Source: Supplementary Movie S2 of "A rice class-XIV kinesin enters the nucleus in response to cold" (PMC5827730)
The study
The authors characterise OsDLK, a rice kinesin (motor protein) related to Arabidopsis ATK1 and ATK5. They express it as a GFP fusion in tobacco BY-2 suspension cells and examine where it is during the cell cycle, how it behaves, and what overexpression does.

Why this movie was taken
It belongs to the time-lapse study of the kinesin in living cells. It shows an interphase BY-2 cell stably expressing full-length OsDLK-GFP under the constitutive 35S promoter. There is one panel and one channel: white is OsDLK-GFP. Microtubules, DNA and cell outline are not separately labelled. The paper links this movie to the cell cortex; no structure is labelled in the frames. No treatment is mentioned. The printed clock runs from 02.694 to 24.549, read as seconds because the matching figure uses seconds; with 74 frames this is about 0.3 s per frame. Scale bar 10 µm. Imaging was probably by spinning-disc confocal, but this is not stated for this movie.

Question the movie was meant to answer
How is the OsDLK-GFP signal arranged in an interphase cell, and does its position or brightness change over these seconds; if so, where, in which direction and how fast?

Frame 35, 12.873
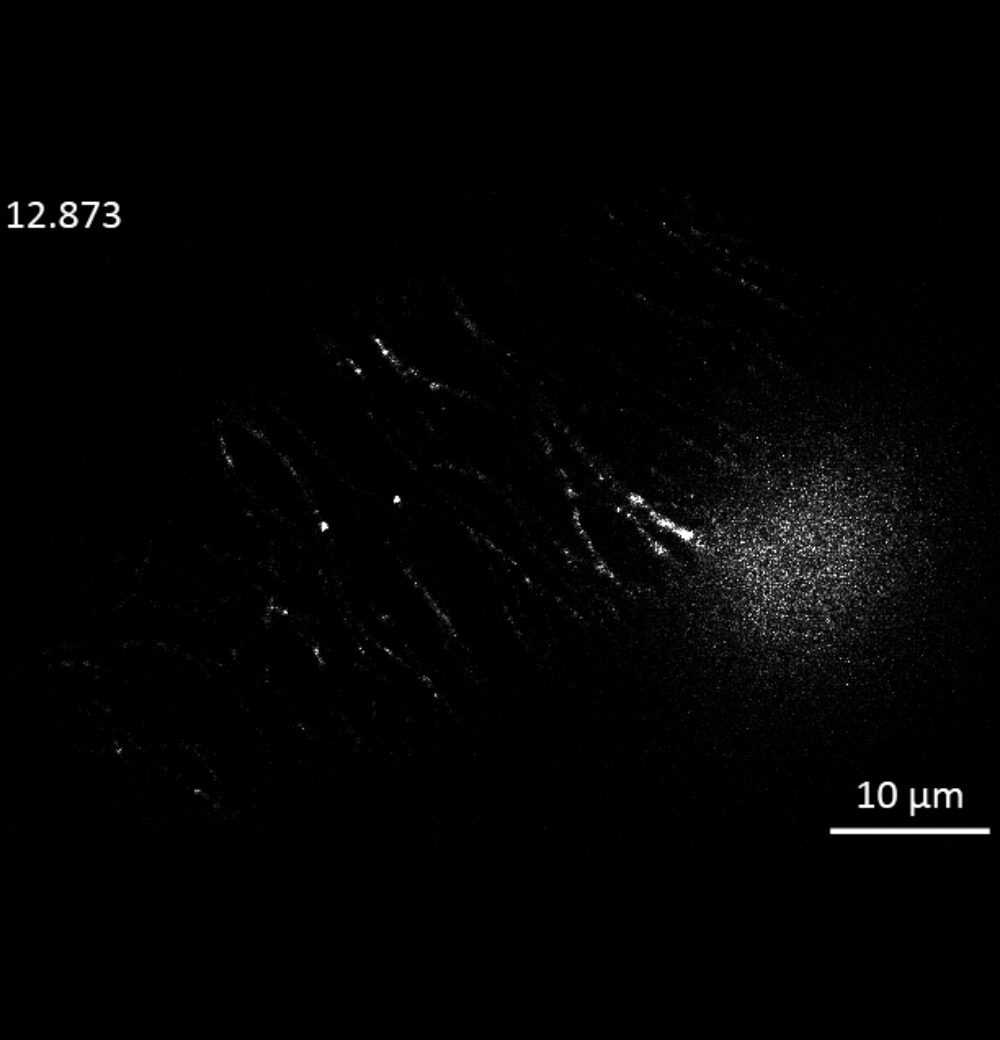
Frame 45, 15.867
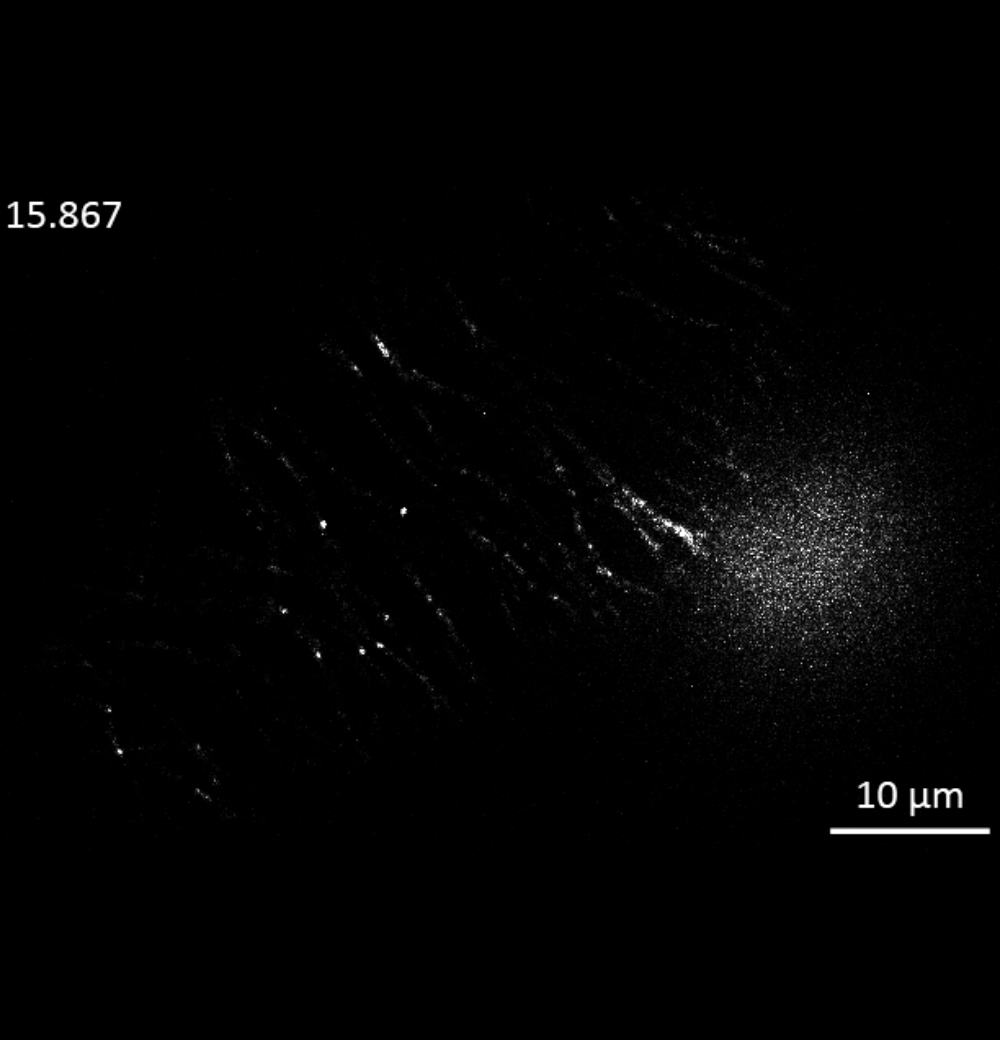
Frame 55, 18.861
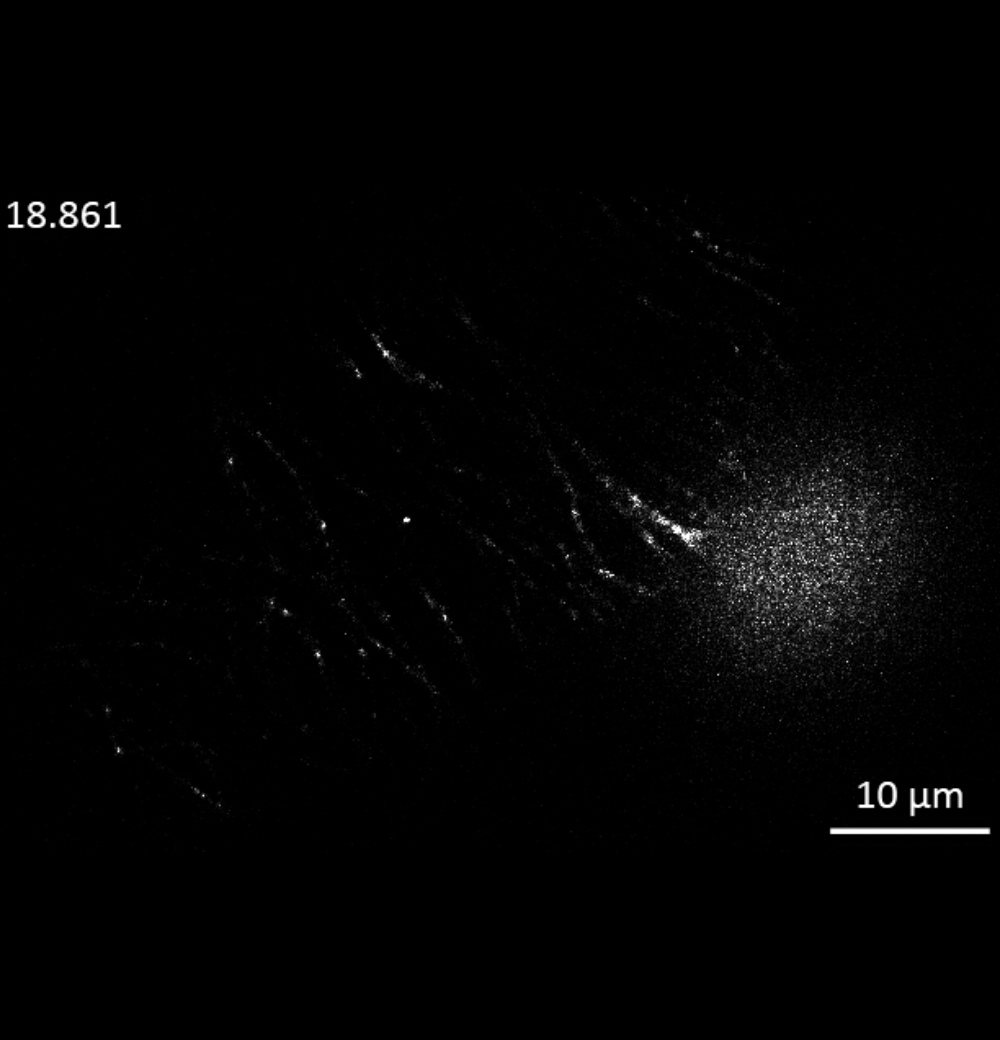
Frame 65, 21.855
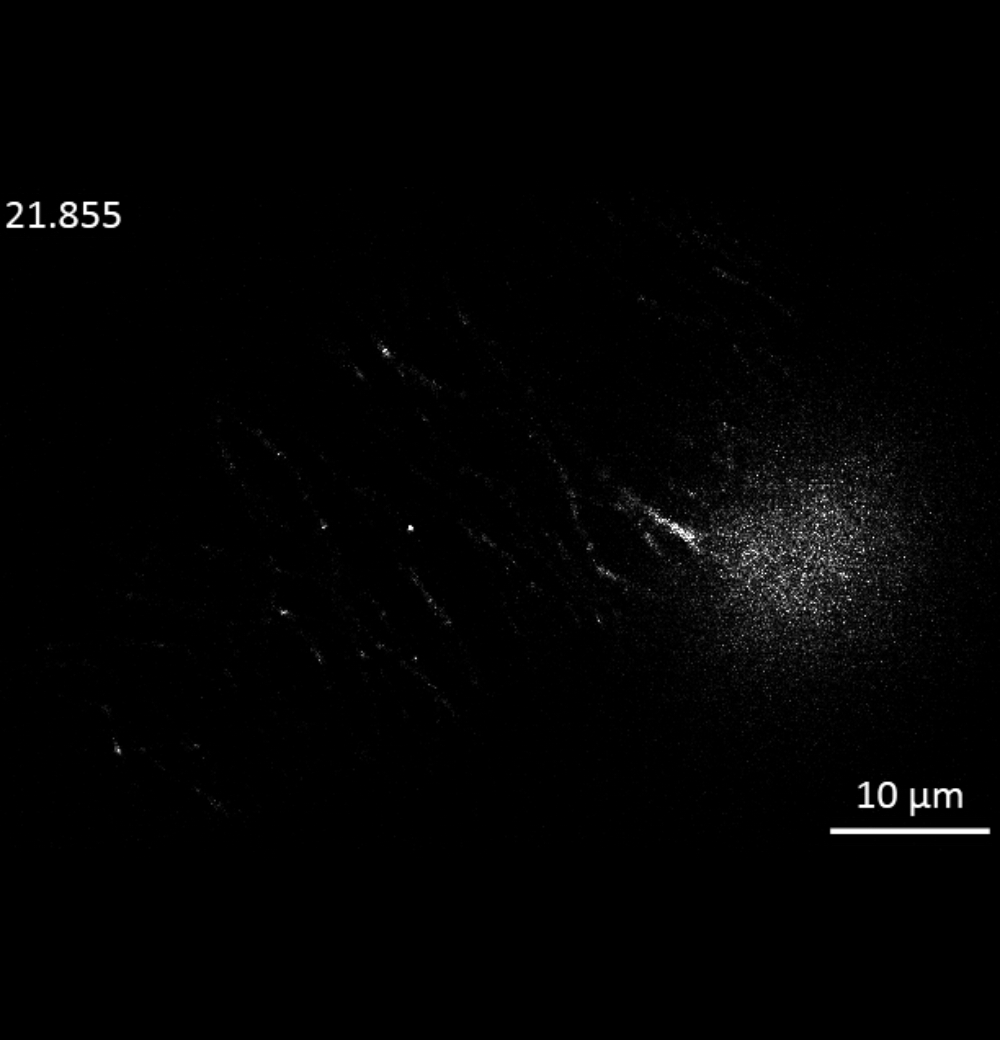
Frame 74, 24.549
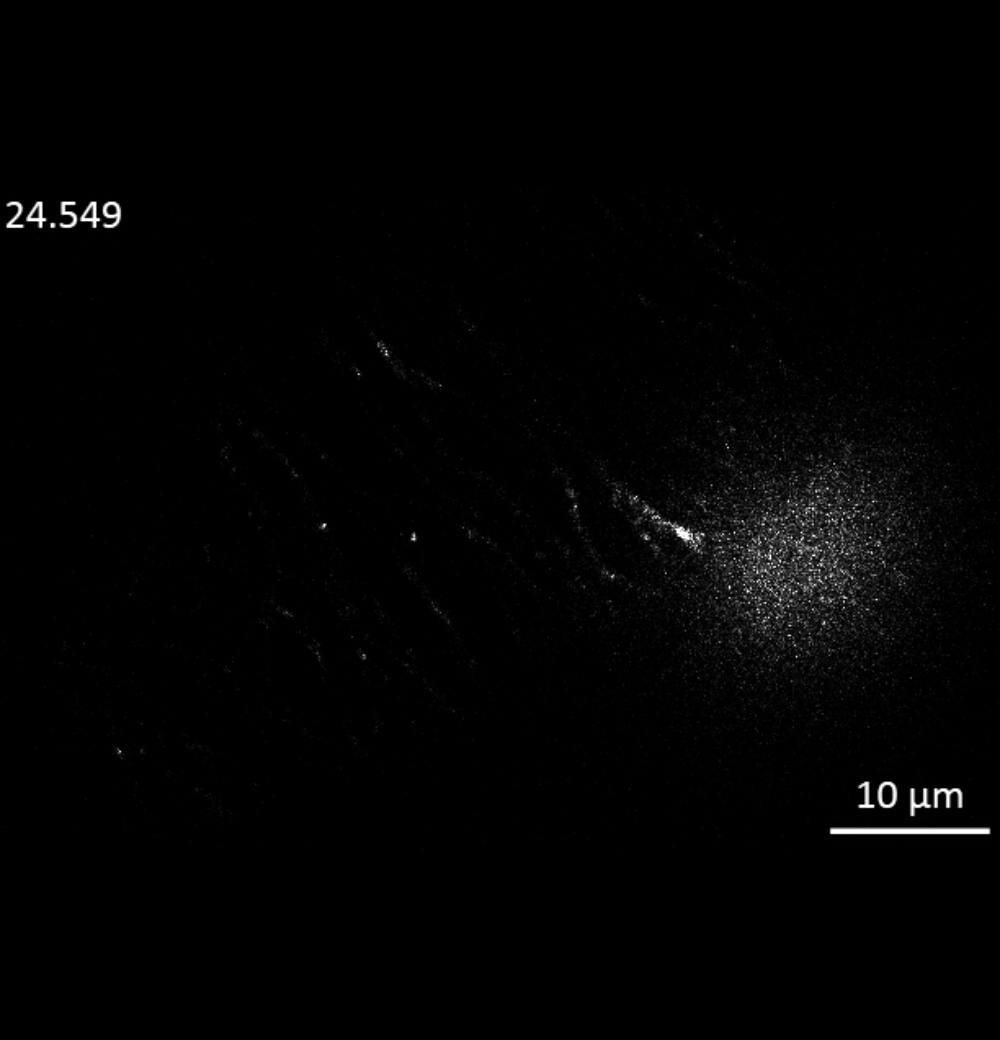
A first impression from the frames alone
The moving cluster keeps its motor load while an equally compact stopped cluster loses it. At about 13 s both clusters are compact and among the brightest spots in the array, and both sit in the same illuminated field. The moving cluster stays bright and tight to the end. The stopped one dims in uneven steps after 15.9 s without changing position. This makes an internal control for bleaching: if bleaching alone drove the fading, two similar spots should fade alike. An inference is that the moving cluster is replenished as it advances, for example by sweeping OsDLK-GFP off the lattice ahead of it at a shrinking end, while the stopped one only exchanges or loses motors. Alternatives are display clipping that hides loss in the brighter spot, a small focus difference, or a stable particle that bleaches poorly.

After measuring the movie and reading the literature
Moving motor spot outlasts its stopped neighbour
In one plant cell, one bright cluster of a fluorescent kinesin that kept moving lost about a third of its light while one similarly bright cluster that had stopped lost about two thirds; the moving one left an emptied track behind it, but whether movement keeps it loaded is untested and the available measurements lean against it.

What cannot be tested comes first. This is one moving and one stopped cluster in one cell. There is no tubulin label, spot bleaching, untransformed control or raw data, and Movie S1 is mitotic. The claim that movement keeps the cluster loaded is untested, and the measurements that bear on it lean against it.

What is seen: at about 13 s the two OsDLK-GFP clusters are alike in brightness, width and clipping. Over the next ten seconds the moving one falls to 0.65 of its signal and the stopped one to 0.35. Clipping, focus, uneven fading of the surroundings and a black offset do not explain this. The stopped spot is typical: 28 immobile peaks keep a median of 0.35. The mover is unusual but not unique: none of the 6 brightest immobile peaks keeps 0.65, yet 2 of all 28 do.

The first reader's wording needs correcting. The mover also fades, from about 15 s. The stopped cluster had been moving until about 8.4 s and dimmed during that run, though overlapping lattice may contribute. It then held steady for over six seconds after halting and only later faded. Loss is not time-locked to stopping, and separate steps were not established.

The more informative feature is the mover's track. Faint motor signal lies ahead and almost none behind. Six bins on its path keep 0.028-0.16 of their signal after it passes, while time- and brightness-matched patches elsewhere keep a median of 0.28-0.44. The excess is clear in four bins and marginal in two, and the bins are neighbours. The simplest inference, about 65% likely, is that this cluster rides a retreating microtubule end. Stripping of motor from an intact microtubule is not excluded.

Does sweeping keep it loaded? The visible signal on the path is about 1,140 units against a cluster of 8,500-10,000; the best-fitting model needs about six times as much. Trimmed faint lattice could hide supply, but change in intensity hardly follows speed. The early 20% gain is the one point in favour. Slow exchange or chance explains the difference as well or better.

Figure 6c already shows both clusters, the blue-marked one dimming, and Figure 6b shows the cleared wedge, without comment. Figures 4 and 10 do not test it. The Discussion leaves shrinking-end transport open. The nearest known result is moss CLoG1 on depolymerising cortical ends; yeast kinesin-14 Kar3 tracks disassembling plus ends. What is left is one apparent case for a plant ATK-type kinesin.

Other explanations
Cause of the brightness difference: (a) slow exchange of an end-held or tighter cluster, without replenishment by motion, about 45%; fits the mover's fade after 15 s and the 2 of 28 immobile peaks that also persist. (b) Chance difference within one pair, about 30%; against it none of 6 comparably bright immobile peaks keeps 0.65, but this is still one mover. (c) Sweeping, about 15%. (d) Stable or autofluorescent particle, about 7%; filament-following motion and the emptied track argue against it, no control exists. (e) Clipping, focus or illumination, about 3%. Of the track: a walking cluster on a microtubule already bare behind it is made unlikely by signal present in those bins before passage and gone after; motor stripped from an intact microtubule cannot be excluded without a tubulin label.

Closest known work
Nearest, opened: PMC5944918, moss CLoG1-mEGFP gathers as a spot on depolymerising cortical microtubule ends, with tubulin label, slow 1.7 and fast 7.9 um/min, 46 ends. Same: end-riding spot in plant cortex. Different: not a kinesin, slower. PMC10281266 (opened, passages): yeast kinesin-14 GFP-Kar3 tracks disassembling and growing plus ends in lysate; same motor family, different organism. PMC5827730 (opened): source; spots shown, shrinking-end transport raised as a possibility. PMC6037785 (opened, passages): HSET multi-motor clusters are processive (tubulin cargo 8.9 um/min) and dwell at minus ends; it cites processive kinesin-14 clusters in plants, original not opened. PMC9380777 (opened, passages): Arabidopsis ATK1/ATK5 in spindles; search words shrink, cortical and depolymeri gave nothing of this kind. PMC4338441 (opened, passages): Kar3-Cik1 processive, binds Bim1; nothing on shrinking ends in the words searched. PMC5852081 not opened. Left as new: one case of apparent end-riding by a plant ATK-type kinesin-14, with the time-matched emptying of its track, and one moving-versus-stopped brightness comparison.

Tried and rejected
Clipping, black offset, focus, unequal local fading and duplicated frames as causes. Shared flicker: weak, r = 0.18. One-sided signal in a static average as proof of an end: rejected, because among 70 static peaks the 90th percentile contrast is 24; the time-matched emptying test replaced it. Sweep model with full capture: better than none (sum of squares 115 versus 128), best fit 86 needs 5.9-fold supply. Speed versus intensity: r = 0.42 for level, 0.11 for change. Free-running linker retention values are biased by detection and were replaced by fixed-position photometry. A check's list of 25 wrongly included the stopped spot and a fixed-position reading of the mover; a check excludes both and the median stays 0.35. Ahead/behind values on the stopped spot's path are contaminated by the bundle and the spot.

